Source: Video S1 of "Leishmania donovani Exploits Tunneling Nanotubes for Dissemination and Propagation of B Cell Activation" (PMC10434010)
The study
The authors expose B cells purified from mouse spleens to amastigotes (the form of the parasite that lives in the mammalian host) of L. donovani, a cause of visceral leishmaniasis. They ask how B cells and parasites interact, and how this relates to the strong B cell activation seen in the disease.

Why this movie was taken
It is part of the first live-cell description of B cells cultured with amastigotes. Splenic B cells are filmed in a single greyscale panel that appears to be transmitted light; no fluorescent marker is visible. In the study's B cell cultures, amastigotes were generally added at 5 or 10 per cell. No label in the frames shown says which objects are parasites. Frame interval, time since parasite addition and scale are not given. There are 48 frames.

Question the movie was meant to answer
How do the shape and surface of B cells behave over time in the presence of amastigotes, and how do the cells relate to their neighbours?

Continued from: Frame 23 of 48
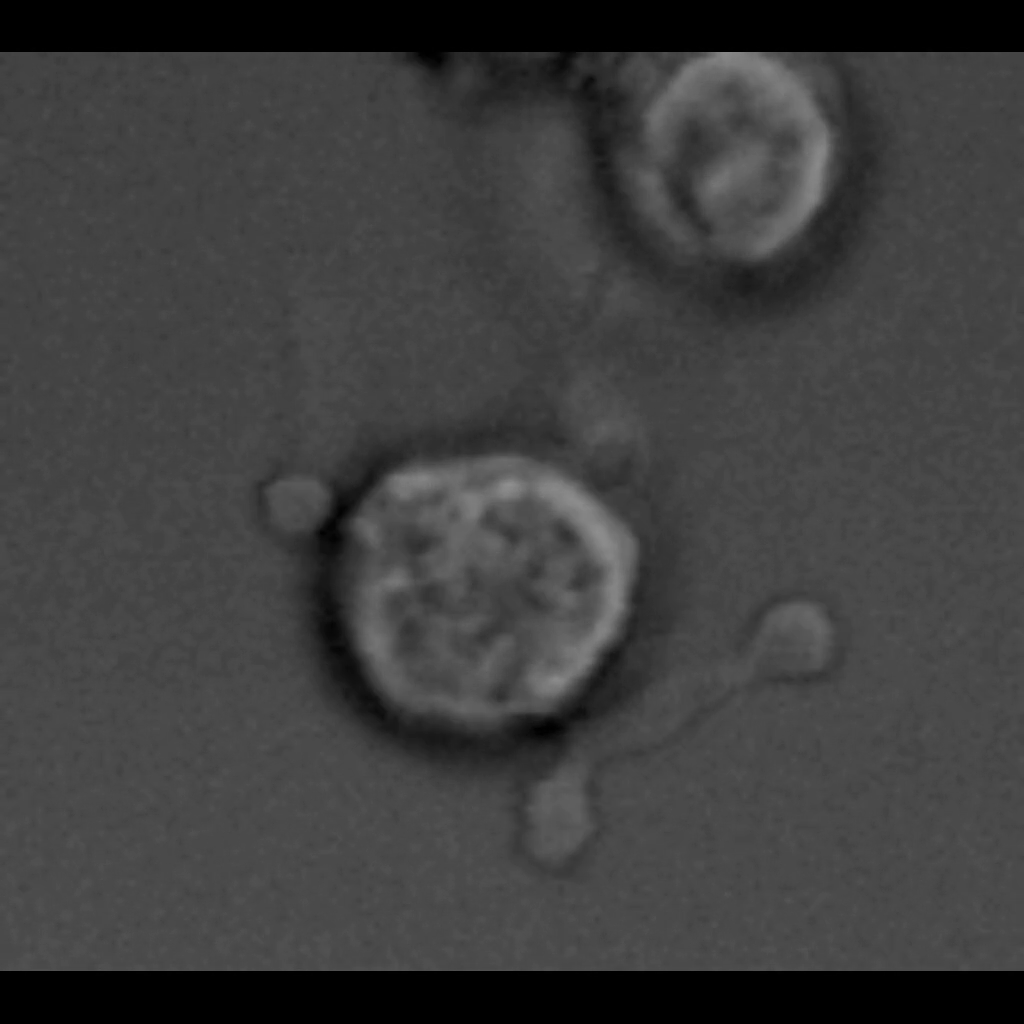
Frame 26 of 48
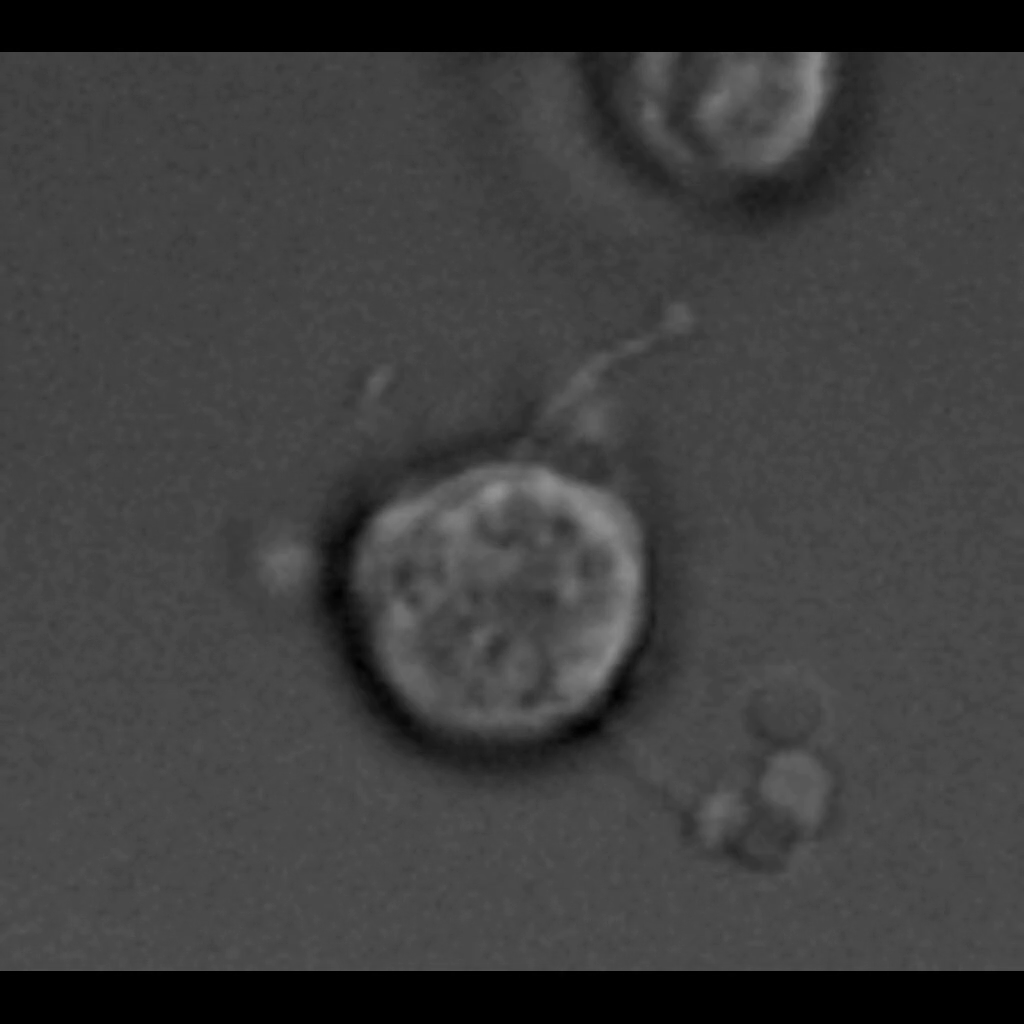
The central B cell's forked extension turns from two bulb-tipped arms into a cluster of about four rounded bodies on a thin, faint stalk. The short arm first blurs; a bright bulb, smaller dark and blurred swellings, and the far bulb then line up like beads before bunching together. Soft membrane tubes can bead when tension outcompetes their stiffness or actin support, so pearling with fluid gathering in the swellings is plausible. Folding, tilting arms could reveal existing lobes instead. In other work, dying monocytes also form beaded extensions, rapidly and several at once after blebbing (PMC4490561), but this cell extends one forked process and its body stays intact. Bound amastigotes within the cluster remain possible, and none has clearly detached.

The cell rocks back by roughly 15°, mostly in the last interval, when the flank bulb, the stalk's root and the internal texture shift together.

On the neighbour-facing side, a wavy filament comes into view and then shows a knobbed tip, consistent with a flexible filament entering focus. It points toward the receding lower neighbour without visible contact.

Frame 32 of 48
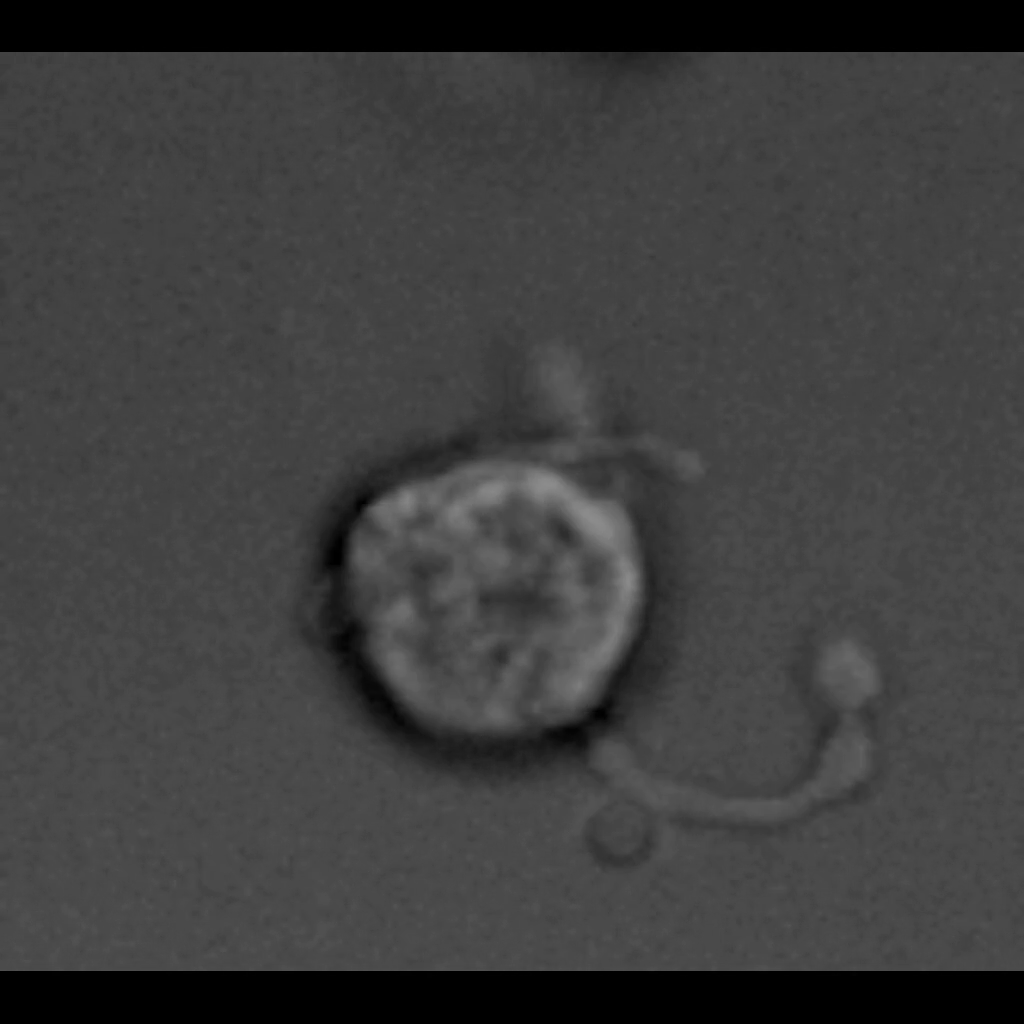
The central B cell's beaded extension opens out and its shaft becomes smooth again, so the pearling appears at least partly reversible. The cluster first separates into two arms, a short one ending in a round bulb and a longer chain. That chain still shows beads when fully spread, so the earlier cluster was not just folded lobes. The shaft then becomes a continuous, curved tube rooted at the cell margin, though a terminal bulb and a smaller swelling just behind it remain. Falling membrane tension or cytoplasm flowing back into the shaft could do this; renewed actin support is another possibility. Beads that vanish this way were probably not separate amastigotes, although the terminal bulb could still hold one. The short arm's bulb lies beside the tube's base with no visible neck, so its attachment is unclear.

The internal texture and fork root move one way around the cell by roughly 15° and then back by about as much, so the cell keeps rocking; the flank bulb follows at first. The flank bulb shows a clear neck before blurring. The neighbour-facing filament swings upright, then folds down near the cell, as the neighbour leaves view without visible contact.

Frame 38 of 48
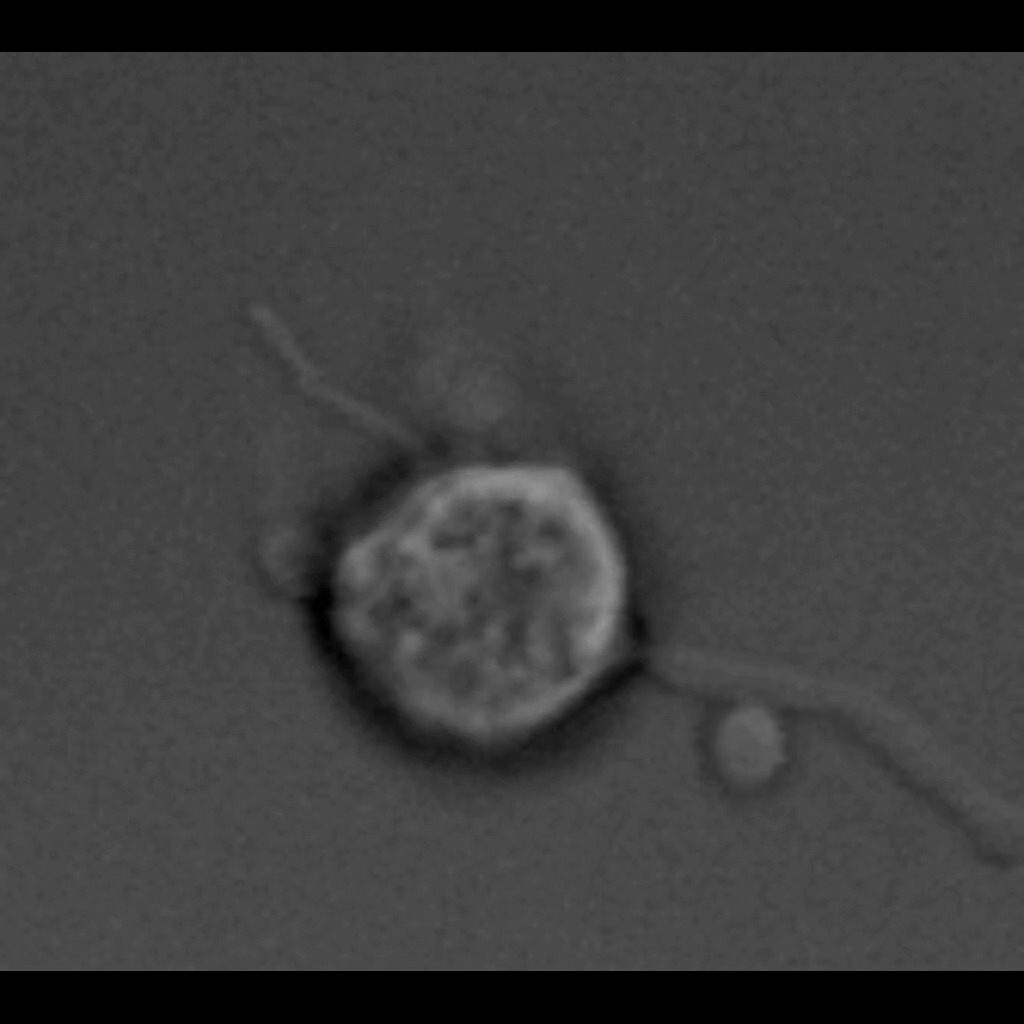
The central B cell's long protrusion straightens from a curve into an arm that now leaves the field, with at least 1.5 cell diameters still visible. It first unfolds at nearly constant length, so only a modest late elongation is supported, by membrane drawn from the cell or by actin growth. Beads return along its shaft, then smooth out again, which strengthens the case for reversible pearling. Its terminal bulb has left view, so its fate is unknown.

The cell turns by roughly 25° in one direction and carries the arm's root with it, by a little more, about 35°. The flank bulb moves much less overall, probably because it swings on its flexible neck, or because the turn is oblique. The round body beside the root follows, suggesting attachment, but no neck is seen and a bound amastigote remains possible.

The neighbour-facing filament sweeps across the cell in the direction of this turn but farther, so it also pivots on its own. The long arm's outer part finally swings the opposite way, so one shared flow cannot explain both. The margin stays angular at the root, perhaps under local tension. A thin filament repeatedly appears beside the flank bulb, probably through focus.

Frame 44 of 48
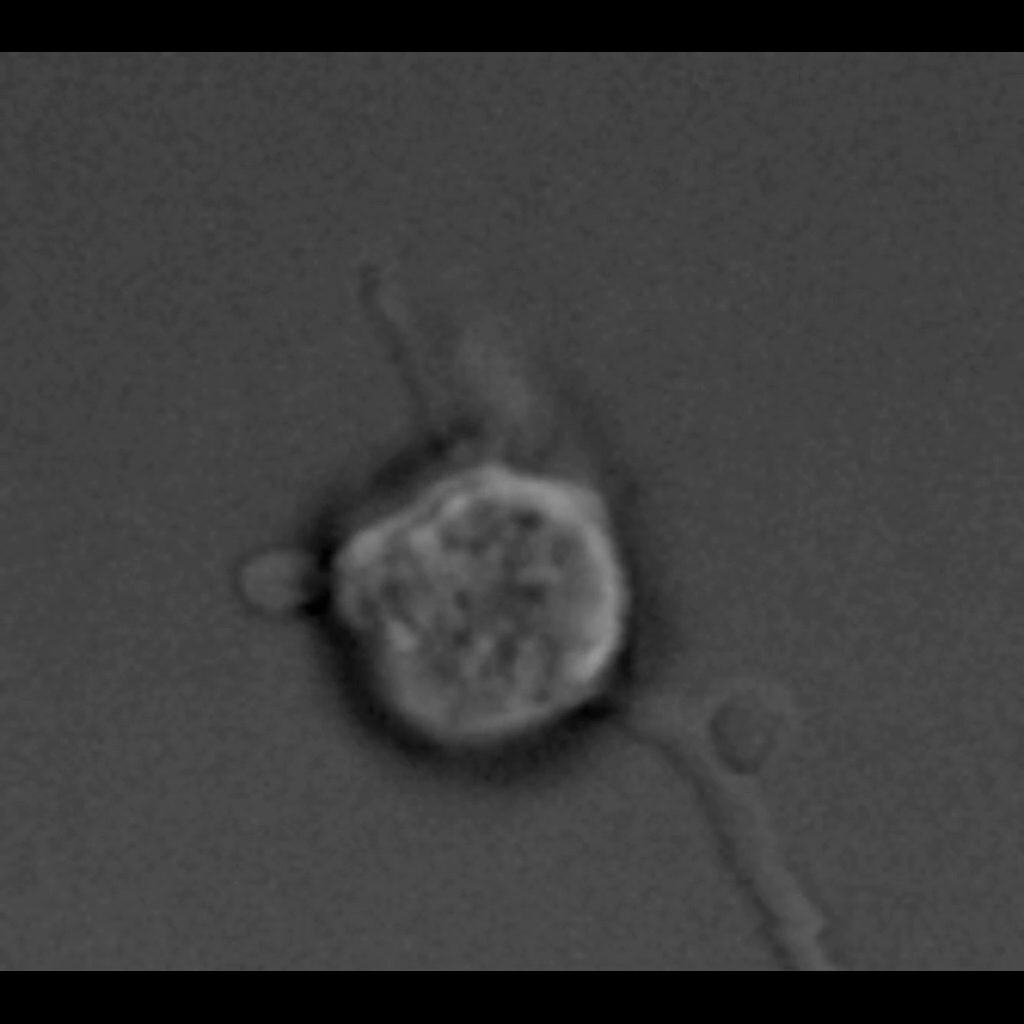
The central B cell now carries its long arm as a flexible tube of settled size. The arm's tip comes back into view, and its length stays near 1.5 cell diameters while it sweeps away from the side where the neighbours had been, swinging back once before leaving the field again. The late elongation I suggested was therefore not sustained. The tip is blunt and only slightly swollen, so the former terminal bulb was probably absorbed into the tube, as relaxed pearling would allow, though release out of view is possible.

The round body stays near the root while the arm sweeps past it, so it does not ride on the shaft. A pale, widened base finally points toward it, which favours its own short tether, the fork's second arm; a bound amastigote remains possible.

The cell rocks back, its internal texture turning by roughly 10° and the arm's root by about 15° the same way, so whole-cell turning accounts for most of the root's movement. The flank bulb scarcely shifts overall, as its flexible neck would allow, and refocuses as a smooth oval. The opposite filament swings back and forth. The cell remains intact, with angular margins beneath its protrusions.

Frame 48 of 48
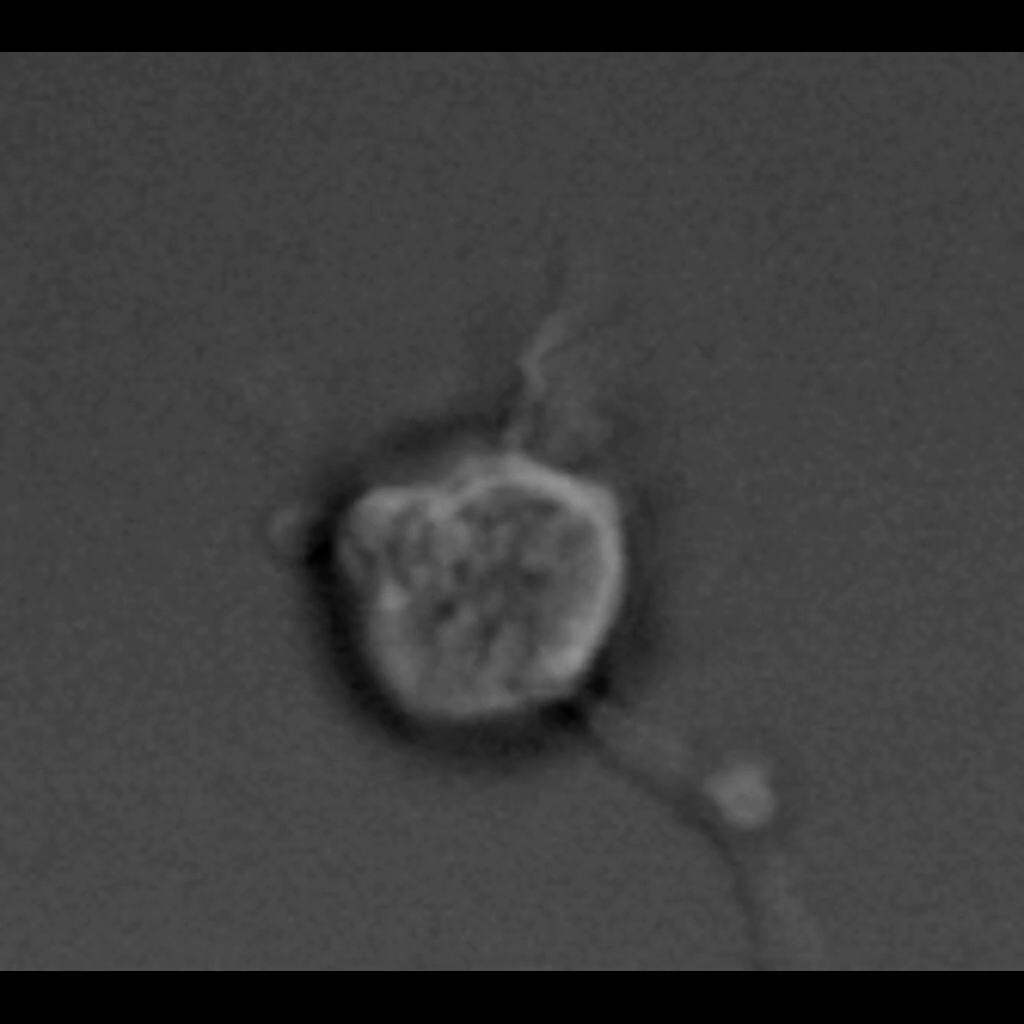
The B cell ends the movie intact and still carrying flexible protrusions, while its body takes on a lobed shape. A shallow indentation deepens between the flank lobe and the rounder main region, mostly in the last two intervals. Uneven cortical tension, perhaps over an off-centre nucleus, could shape this; a slight tilt could exaggerate it.

The flank bulb swings upright and back around its dark neck, then fades, more likely tilting out of focus than retracting. The neighbour-facing filament flips across mainly in the final interval.

The long arm straightens, then curves and blurs. The round body moves outward early, then stays against the shaft at a similar distance from the root. This weakens my claim that it does not ride on the shaft: it could be a side bulb, a bound particle or a separate short arm overlapping it.

The movie shows lasting yet deformable extensions and no sustained contact between this cell and its neighbours. It cannot show parasite binding or uptake, or whether amastigotes caused these shapes.

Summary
A resting B cell's surface balances membrane tension, cortical actomyosin and internal pressure; that balance probably kept this cell compact while it carried long, soft protrusions. Frame interval is unknown, so times are frame numbers. In frames 1–8 the central cell stayed nearly round while thin processes bent, swung and came in and out of focus, and a pear-shaped body sat on a narrow neck (frame 6). By frame 10 that body had become a finger almost one cell diameter long, and by frame 15 two arms shared its root. A bulb sat on the opposite flank by frame 16, and by frame 23 the long arm was a round bulb on a thin stalk. The extension beaded by frame 26, its shaft was largely smooth by 32, and it beaded and smoothed again by 38, reaching at least 1.5 cell diameters. Throughout, the whole cell rocked back and forth by roughly 10–40° at a time and carried its protrusions with it. It ended intact but lobed, the long arm still rooted (frame 48). The two neighbours, in contact early on, drifted out of view.

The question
The movie answers this partly. It clearly shows that this B cell's surface is mobile while its body changes modestly: thin processes rearrange, partly because the cell turns (frames 1–6), a bulb becomes a long, forked extension (6–15), and that extension beads and smooths (23–38). The body develops temporary corners and a final indentation (8, 48). Neighbour relations are less clear. The two neighbours stay together early (1–8), but the central cell makes no sustained contact with them; a possible filament touch near frame 16 did not last. The movie does not show whether amastigotes cause any of this: no parasite is identifiable, this recording has no parasite-free control, and only one cell is followed throughout. In another recording from the study, a fluorescent body, probably a labelled parasite, is rough, granular and about 0.4 of a B cell's diameter across. The rounded bulbs here are smooth and about a quarter of the cell's diameter, so they do not resemble it.

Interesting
First, the long extension beads and then smooths, twice (frames 23–38). This suggests a soft membrane tube whose tension or actin support varies. I am moderately confident in the beading, less in its cause. Imaging membrane and F-actin dyes together in 3D, with osmotic shifts or actin inhibitors, would test it.

Second, bulbs sit on narrow necks at two separate sites (frame 23). They could be blebs, bound amastigotes, or early blebbing in a stressed cell. The frame 6 bulb deformed into a finger, and the flank bulb is smooth and small, so I favour membrane at both sites, less surely for the flank. Fluorescent parasites, a DNA dye resolving kinetoplasts, annexin V and parasite-free controls would separate these.

Third, the cell rocks rather than spinning: it turns one way (frames 9–16), back (16–21), repeats in shorter swings, makes one longer turn (29–38), then returns part of the way. Internal texture and the arm's root turn together, so I am confident in the rocking. Its cause is open: fluid motion could push on the long protrusions of a weakly attached cell, or the cell could turn itself. Comparing live with fixed cells, and following free beads nearby to read the flow, would distinguish these.

